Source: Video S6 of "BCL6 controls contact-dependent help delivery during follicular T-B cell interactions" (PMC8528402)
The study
The authors use intravital two-photon imaging in mice to ask what the transcription repressor BCL6 does in helper T cells that interact with B cells in lymph node follicles.

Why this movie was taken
It is one of a pair comparing T cells with one or two intact Bcl6 copies; this one should show Bcl6+/− OT-II T cells. Filmed in a follicle of the draining lymph node 96 h after HEL-OVA immunization. Left: fluorescence, with MD4 B cells in red (dsRed) and T cells carrying the FRET calcium reporter YC-Nano-50CD in blue to cyan (its CFP signal). Right: pseudo-colour FRET ratio of the T cells, reporting intracellular calcium. The small pink-white objects are not identified in the paper. A white circle marks one T cell during contact with a B cell. The printed clock runs 00:00 to 23:48, read as min:s, about 31 s per frame. Scale bar 20 µm.

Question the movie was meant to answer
Does the calcium signal of the T cells change when they contact B cells, and if so by how much?

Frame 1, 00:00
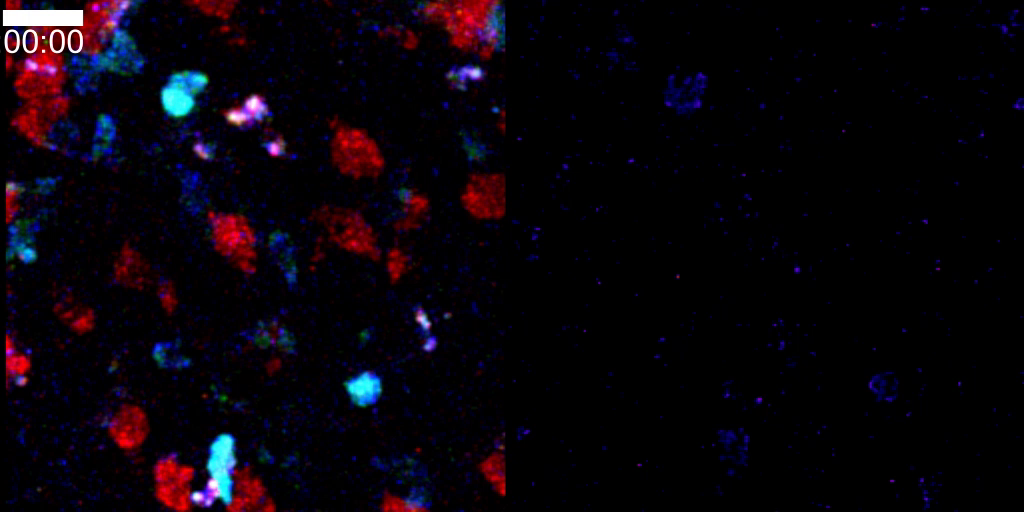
This lymph node follicle is a place where helper T cells test B cells for the antigen they share. MD4 B cells bind HEL through their receptors, take up the linked HEL-OVA and can display OVA peptide on MHC II. OT-II T cells recognise that peptide. In T cells generally, receptor engagement releases calcium from the ER and then opens CRAC channels in the plasma membrane, so cytosolic calcium rises within seconds to minutes and can activate NFAT. The cameleon YC-Nano-50CD folds when it binds calcium, raising its FRET ratio. BCL6 drives the follicular helper programme, and these T cells probably carry one intact copy. The movie asks how strongly such cells signal when they touch a B cell.

At the start, the brightly labelled T cells are near resting calcium: all three sites where they lie show only faint, low-ratio traces. One is compact and stands clear of B cells, while another is elongated, as crawling T cells often are, and lies between two B cells. Its low ratio suggests that proximity alone is not triggering a strong signal, although a single optical view cannot prove membrane contact. Dimmer cells in the reporter channel may be deeper T cells, weak expressers or autofluorescent cells.

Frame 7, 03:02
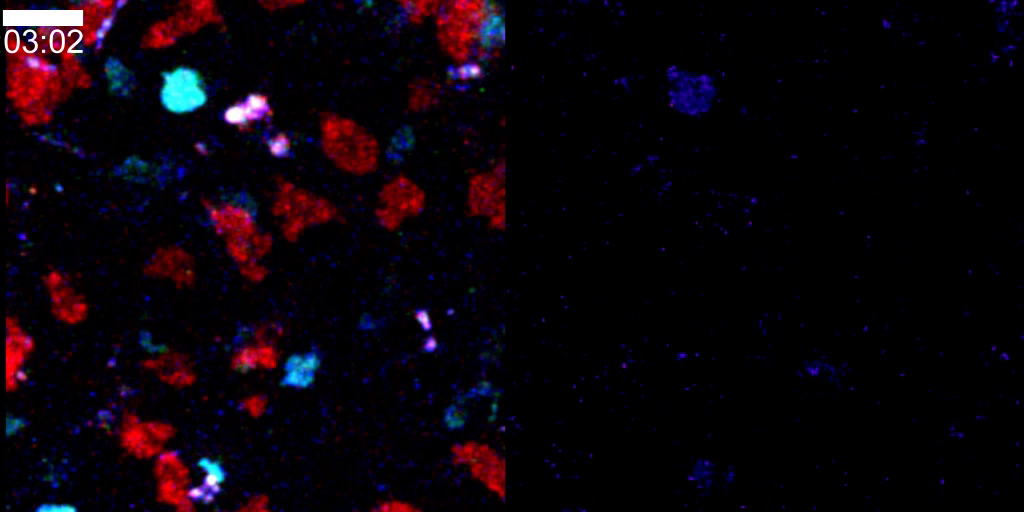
The T cells keep patrolling in three dimensions with calcium near rest, so this interval shows search rather than strong antigen signalling. The compact T cell that stood clear of B cells shrinks and is gone by about 02:00, and the elongated one fades from between its B cells over the same period. Both probably crawled out of the imaged depth. A different T cell emerges near the centre at about 01:00, draws in a trailing tail, probably its uropod, and rounds up by 02:32 beside a B cell that is itself coming into view. Its ratio stays barely detectable, which again argues against proximity alone triggering a large response.

The upper T cell behaves differently: it stays put and goes from two-lobed to round. T cells often stop when calcium rises, but this one's ratio remains at the low end. Its fuller ratio trace may simply reflect more of the cell lying in view. B cells also creep and change shape, so both partners contribute to encounters.

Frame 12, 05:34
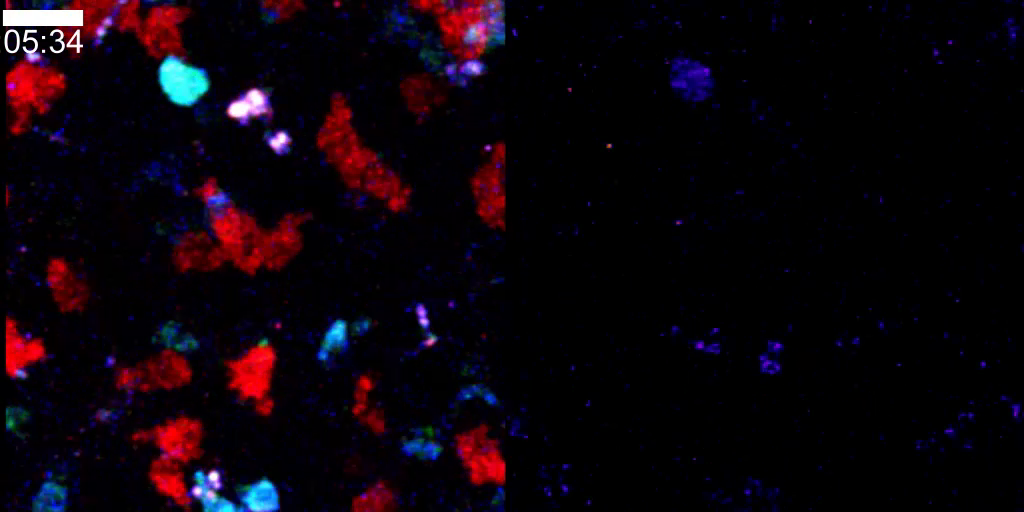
The T cells are still sampling the follicle without a strong calcium response. The central T cell ends its brief stay near the brightening B cell. At 03:33 it extends a thin process toward that B cell, rounds up again by 04:03, then elongates from 05:04 and crawls away. Because the cell body was shifting away, the process was probably a trailing uropod, though a brief probe is possible. Its ratio never rises above scattered speckle, so no productive antigen recognition is evident.

The upper T cell remains nearly in place while a B cell creeps toward it. The T cell briefly tapers toward this neighbour around 05:04, and the two nearly abut by 05:34. Its ratio stays low, so any contact has not yet triggered a detectable calcium rise. More T cell body enters view beside B cells below, again with only faint ratio signal.

B cells also crawl and gather: two meet and share one elongated outline, while three others cluster. B cell movement therefore helps determine which cells T cells can meet.

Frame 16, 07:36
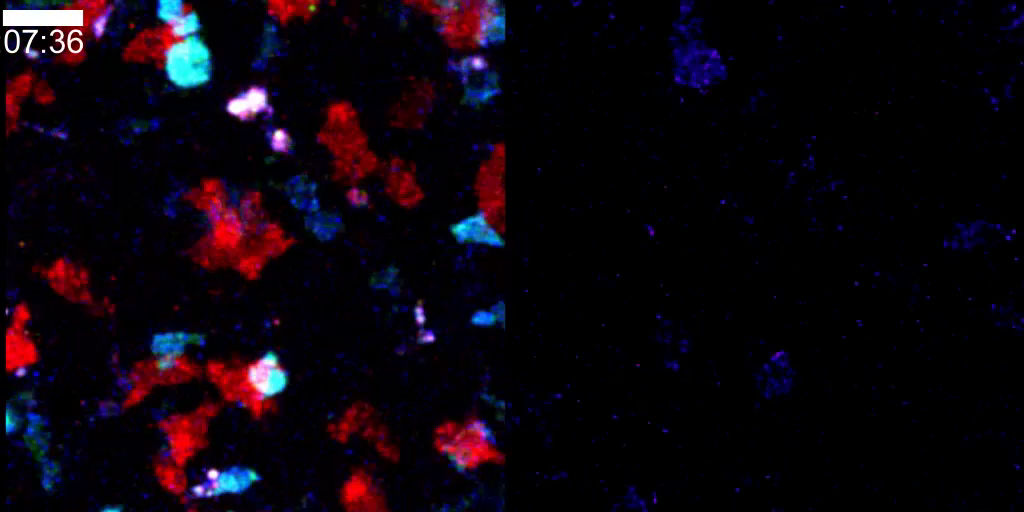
A T cell now makes the closest B cell contact so far, and its calcium probably rises weakly as it engages. Only a small cap of it shows at the top of a bright B cell at 05:34. By 06:35 it overlaps the B cell as a compact, rounded body, and it remains attached through 07:36. Staying put for at least 1 min suggests adhesion, perhaps through integrins and SLAM-family receptors, rather than passing by, although overlap in depth could mimic contact.

The ratio panel runs one frame, about 30 s, ahead of the fluorescence, so its higher values at 06:05 belong to the T cell at 06:35, just as its body comes over the B cell. The YFP-to-CFP balance in the fluorescence is also highest at 06:35. It falls by 07:05 while the overlap hardly changes, and B cells alone give almost no ratio signal, so dsRed leakage is an unlikely cause. This fits a brief, weak TCR signal on first engagement, still at the low end of the scale. Attachment then continues as the signal declines.

The upper T cell stays low as another T cell arrives beside it and the adjacent B cell. A further T cell enters next to a B cell, also at low ratio.

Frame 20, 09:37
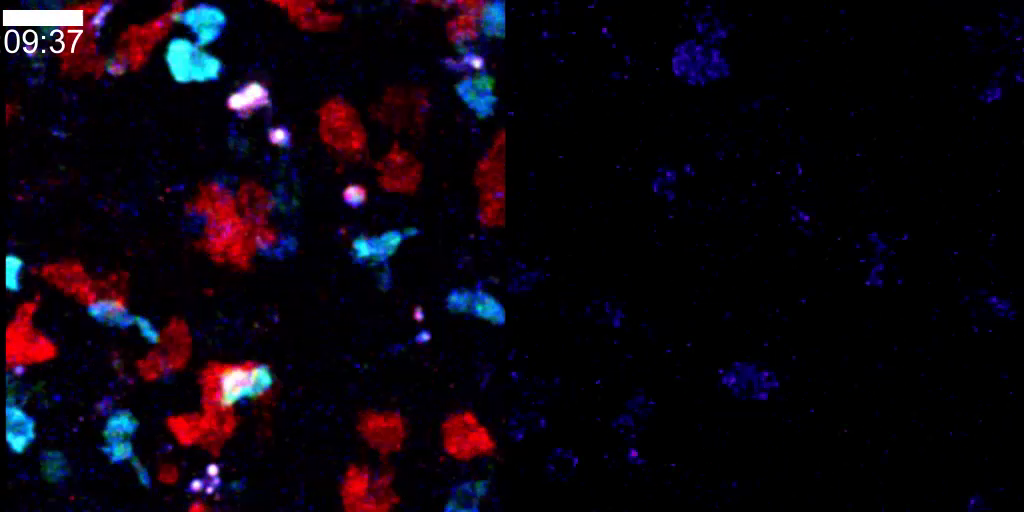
The bound T cell has now held its B cell for about 3 min, keeps remodelling the contact, and gives a second small calcium rise as it spreads again. It slides partly off the B cell and becomes lobed and irregular by 08:36-09:07, with its ratio back near rest, then spreads over the B cell by 09:37, so adhesion seems to persist while its actin cytoskeleton stays active. The ratio rise displayed at 09:07 belongs to the T cell at 09:37, because that panel leads the fluorescence by a frame. It fills nearly the whole cell at roughly three times the preceding display level, and the YFP-to-CFP balance rises with it. The ratio panel at 09:37 already shows it fading. Renewed spreading and a weak TCR-driven pulse therefore coincide, though which causes which is unknown.

A neighbouring T cell shows serial sampling. It leaves one B cell after 08:06, stretches toward a second and reaches it by 09:07, its probable uropod still trailing near the first. Its ratio stays near rest. Another T cell leaves a B cell and crawls into open space at about 12 µm/min, also at low ratio, so loose encounters still produce no strong signal. The upper T cell remains parked and low.

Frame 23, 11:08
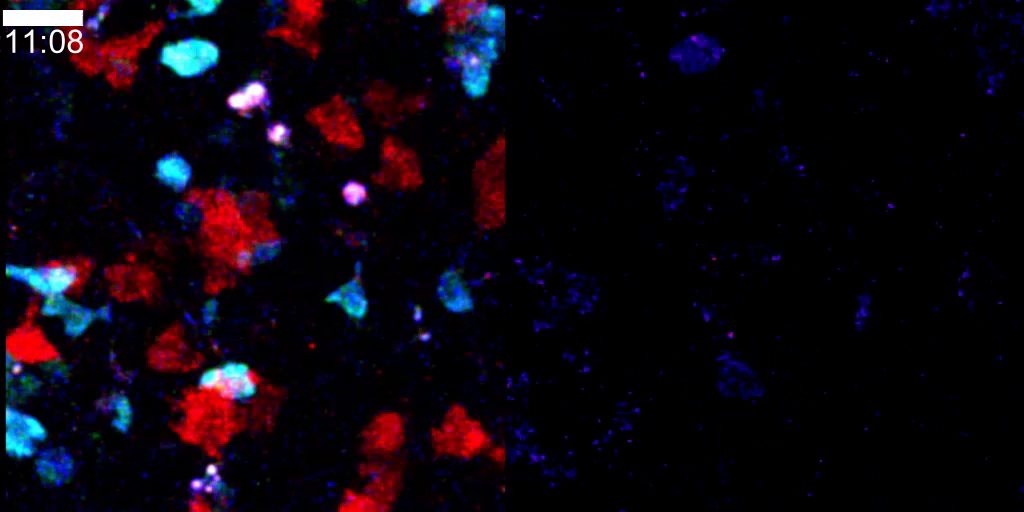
The bound T cell has now held its B cell for about 4.5 min while calcium settles back toward rest, so the pulse at 09:37 did not become a sustained response. The T cell gathers into a compact body. Beneath it, a neighbouring B cell that was separate at 08:36 has pressed against the bound B cell, and the two now share one broad, ruffled outline. The T cell may therefore be touching both, and all partners reshape without separating, as expected of adhesion with active actin.

A new encounter forms nearby. A bright T cell crawls in, reaches a B cell by 10:38 and overlaps it by 11:08 with a drawn-out tail; its ratio shows only low speckle. The serially sampling T cell pulls off its second B cell and moves on, its thin process trailing, which supports the uropod reading. Another T cell appears near the central B cells, points toward them at 10:38, then rounds up slightly apart, also without a clear calcium rise. Two B cells that had shared one outline separate, so B cells too make transient contacts.

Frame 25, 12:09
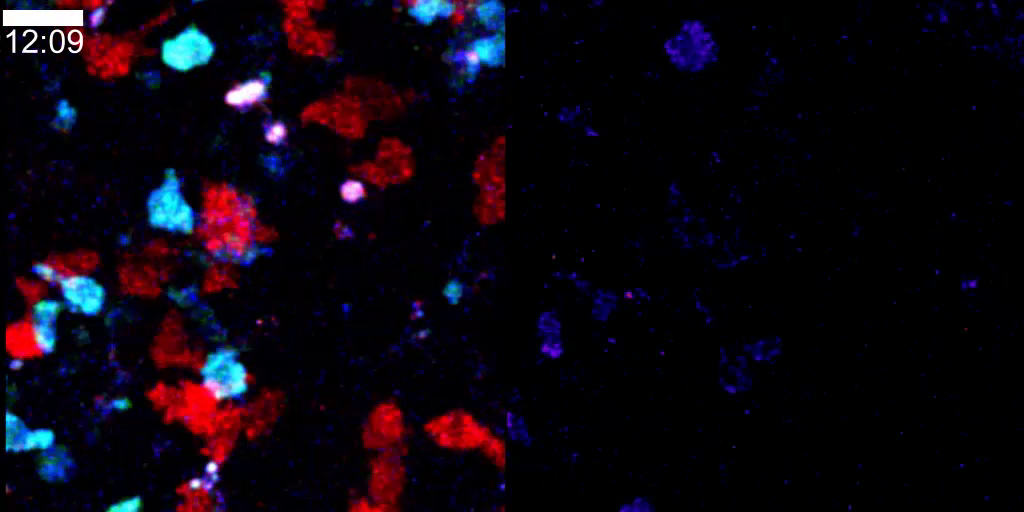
The T cells keep sampling B cells, and one new contact is followed within about a minute by a small calcium rise. The serially sampling T cell probably now tests a third B cell: it moves past the two-cell encounter described last time, reaches a bright B cell by 11:39 and stretches along its flank by 12:09. Its ratio is still speckled at first. The low, cell-wide signal that the ratio panel shows at 12:09 runs a frame ahead of the fluorescence, so it follows the spreading along the B cell. The YFP-to-CFP balance has begun to rise too. This could be weak TCR signalling. The upper T cell also brightens somewhat with no B cell visibly touching it, but from a level that was already high.

The T cell that overlapped its B cell at 11:08 crosses it within a minute, its body clear and only a thin, probable uropod still over it, without a strong response. The long-bound T cell also slides off until only a small patch remains joined after about 5.5 min, its ratio still low; it may be starting to detach. Another T cell crawls about 9 µm to the edge of the large central B cell, also near rest.

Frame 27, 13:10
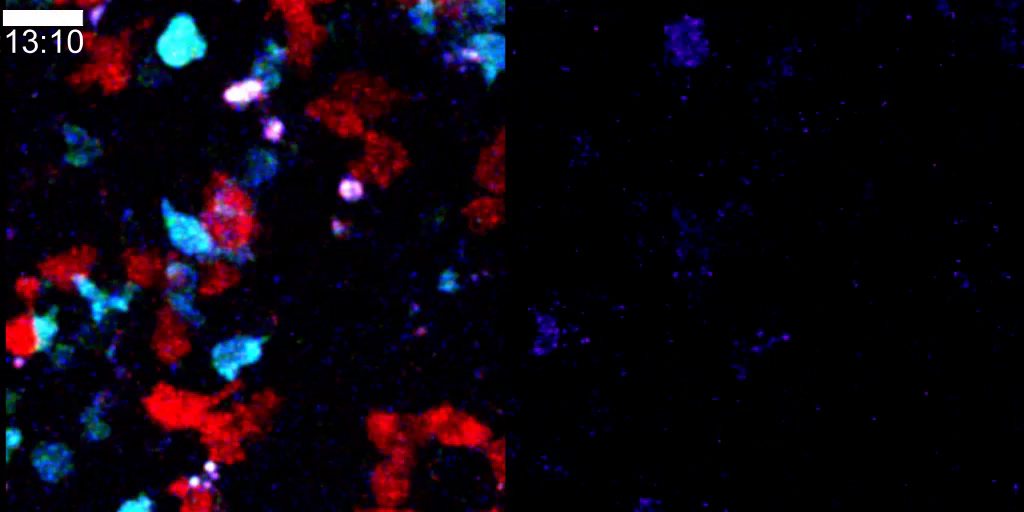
The T cells exchange partners, and one attached T cell now carries a low calcium signal that outlasts a single frame. The serial sampler stays attached and shortens against its bright B cell. From 12:39 its ratio sits at roughly twice the level it had before it settled there, and the YFP-to-CFP balance is raised even where it does not overlap the B cell. This fits weak, continuing TCR signalling, patchy across the cell and still at the low end of the scale.

The long-bound T cell does detach, as suspected: at 12:39 it pushes a lobe away from the B cell, and by 13:10 its body has moved in behind, opening a narrow gap after roughly 6 min together. That lobe was probably a new leading edge. Its ratio falls to its lowest level so far as it leaves. The joined B cells also show a thin process pointing after it, perhaps a stretched remnant of the contact.

As that pair separates, another T cell joins the large central B cell. It touches by 12:39, then spreads along the B cell's flank with a pointed, probable uropod trailing. Its ratio stays at the same faint speckle as before contact. The neighbour that crossed its B cell becomes thin and forked, still touching by one arm, perhaps probing two directions.

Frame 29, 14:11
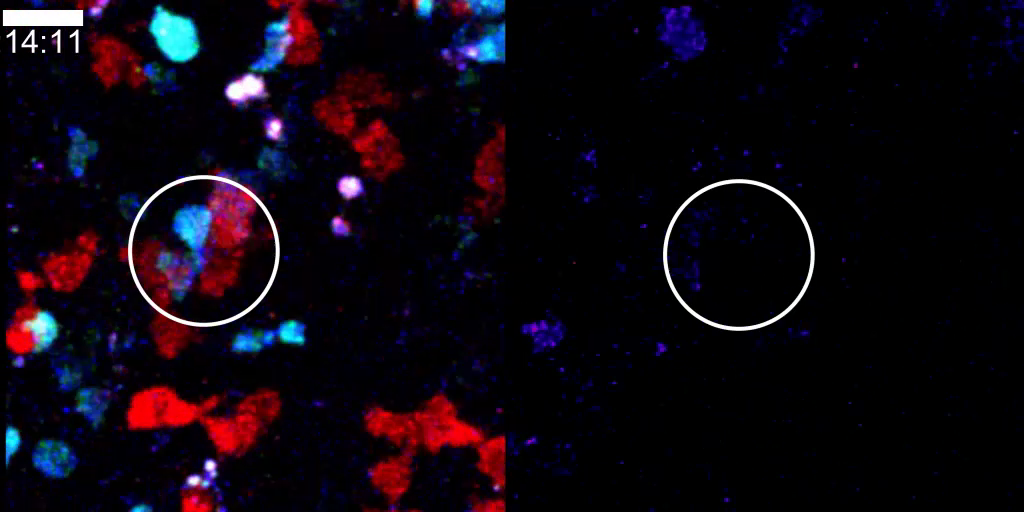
The circled T cell deepens its encounter with the central B cells without a detectable calcium rise. About 1.5 min after first touching the large B cell, it has drawn in its pointed rear and become a teardrop, wedging a narrow tip between neighbouring B cells and against a dimmer reporter-bearing cell. This probably reflects renewed actin-driven probing in a new direction. Its CFP stays bright while its ratio remains faint speckle, no higher than before it touched, so low calcium, rather than loss of the cell from view, is the likely explanation. Little antigen, or weak coupling of the TCR to calcium, could explain this.

The T cell bound to the bright B cell behaves differently. It rounds up against its partner and keeps the raised, low-level ratio it has had since 12:39. The upper T cell shows a similar level without a visible partner, but the bound cell reached it only after contact, so weak sustained signalling is more likely here than baseline. Neighbouring T cells therefore differ in response although both touch B cells.

The T cell that detached by 13:10 reaches away from its former partner, then stretches into two lobes joined by a thin neck, as if squeezing through a narrow gap. The forked T cell disappears, probably leaving the imaged depth.

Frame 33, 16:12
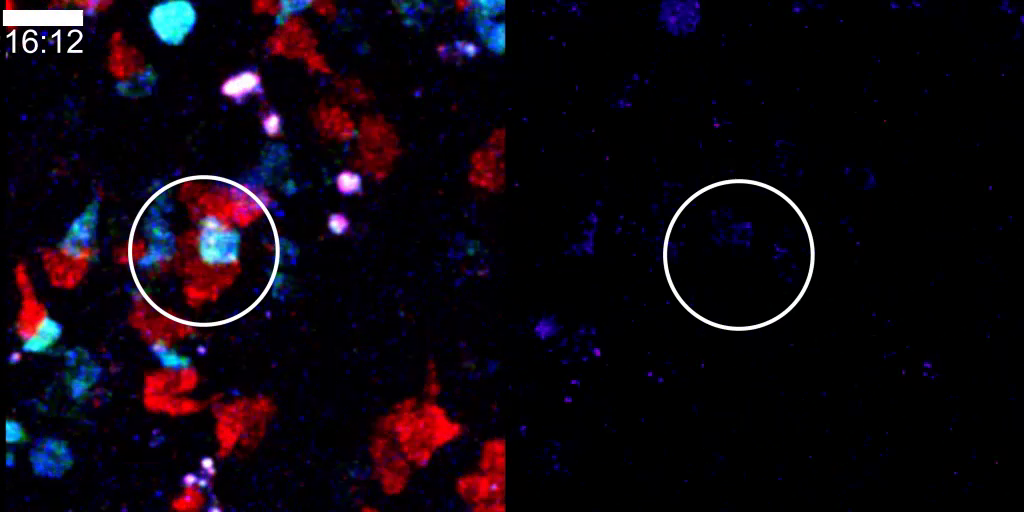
The circled T cell changes from probing one gap to wedging itself between two B cells, and its calcium rises slightly as it does so. It withdraws its narrow tip and rounds up by 14:41, then pushes a lobe between the B cells by 15:11. Its body follows, and by 16:12 it is compact and flanked by both. The low, cell-wide ratio trace displayed at 15:42 belongs to this 16:12 position, because the ratio panel leads by a frame; it is about twice the preceding display level, and the YFP-to-CFP balance rises modestly with it. The panel at 16:12 already shows it fading. This could be a brief, weak TCR signal as the contact grows, although the level is no higher than in the upper T cell, which has no visible partner.

The T cell bound to the bright B cell flattens into a cup along its flank while the B cell stretches away from it. In other lymph node imaging, B cells often tow attached T cells, and this pair may be starting to do so. Its ratio stays at the raised but low level it has held for about 3.5 min, so this contact carries a more lasting signal than the circled one.

Another T cell appears at 15:11 and bridges two B cells by 15:42, with only speckled ratio. The stretched two-lobed T cell thins and disappears, probably leaving the imaged depth.

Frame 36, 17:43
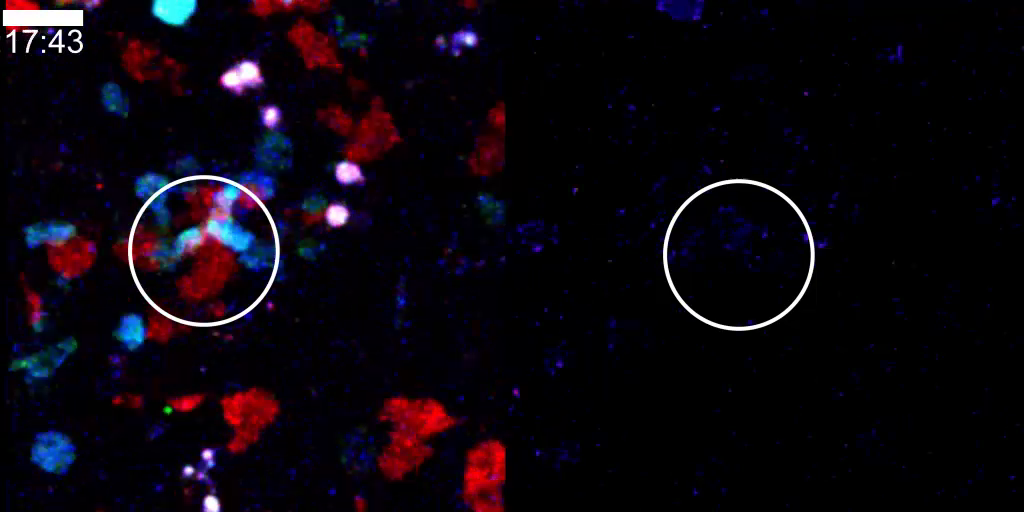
The circled T cell keeps its B cell contacts and remodels sharply, but its calcium stays near rest. It is still round between the two B cells at 16:42. By 17:13 it sends a pointed arm over the upper B cell, and by 17:43 it looks three-armed, draped along the top of the lower B cell. Such branching probably reflects actin-driven probing of several gaps, although the left arm may belong to the dimmer T cell beside it. Its ratio remains faint speckle even as its apparent contact area grows, so more contact does not bring a detectable signal.

The T cell cupped on the stretched B cell stays at one end of it as both shrink together. They probably leave the imaged depth as a pair, which fits towing but cannot prove it. The sliver of T cell still in view at 17:13 keeps a raised ratio, so its weak signal seems to last as long as the cell can be followed, about 4.5 min from 12:39.

Another attached T cell changes from a tapered body to a flat band across its B cell, also at low ratio. The bridging T cell disappears by 16:42.

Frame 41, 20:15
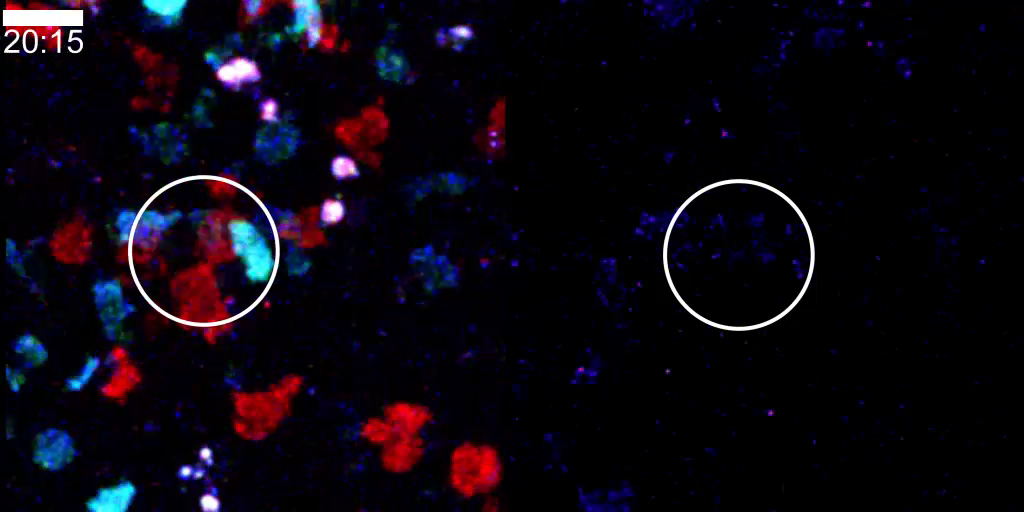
The circled T cell stops draping itself over the B cells, polarises into a single body that slides along their flank, and gives one brief calcium rise as it does so. By 18:44 it has pulled its arms into one broad shape, and by 19:14 it is elongated beside the upper B cell. It then slides downward, still apparently touching at 20:15. The dimmer T cell separates on the other side, so the left arm at 17:43 probably belonged at least partly to it.

The ratio that fills a cell-shaped outline at 19:45 matches the T cell's position at 20:15, because the ratio panel leads by a frame. It is nearly three times the preceding display level, still at the low end of the scale. The YFP-to-CFP balance in the fluorescence also jumps at 20:15 with little change in overlap with the B cell, so the rise is probably real. The panel at 20:15 already shows only specks. A brief, weak TCR-driven pulse fits, although one frame cannot exclude a spontaneous fluctuation.

The T cell banded across its B cell crawls off by 18:44. Lower down, another T cell touches the end of a stretched B cell at 18:44, then separates by 20:15 as the B cell becomes more compact. Both ratios stay low, consistent with adhesion and release without strong antigen signalling.

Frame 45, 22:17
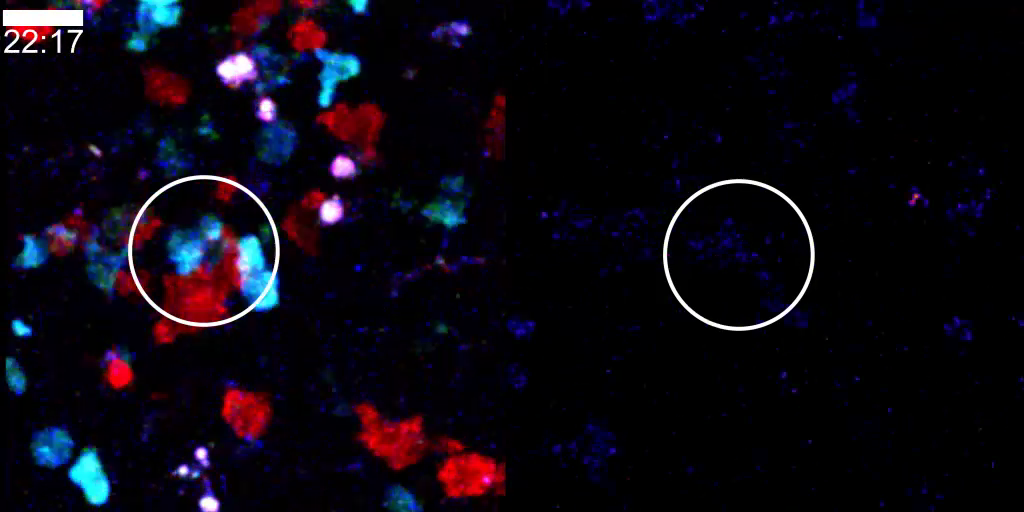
The circled T cell keeps crawling along its B cell partners while calcium stays near rest, so the rise at 20:15 was a brief pulse rather than the start of a sustained response. It shortens against the upper B cell at 20:45, sends a narrow lobe downward by 21:46, and by 22:17 its body follows to the flank of the lower B cell. This extend-and-follow cycle suggests actin-driven migration along the contact rather than a stable synapse. Its CFP remains bright while only sparse ratio specks are present.

A second T cell comes into view between the B cells by 21:16, then becomes lobed and settles on top of the lower B cell. Its faint ratio is no stronger than that of T cells elsewhere. The two B cells also draw into one broad outline, so several cells may now share contacts without obvious antigen signalling.

The T cell that had released the stretched B cell below crawls on to the edge of the central cluster, so it exchanges partners rather than leaving the follicle plane. A smaller T cell that had come up beside that same B cell shrinks from view by 21:46, probably leaving the imaged depth. The highest-ratio spot in the field overlies no clear T cell, so it is probably noise.

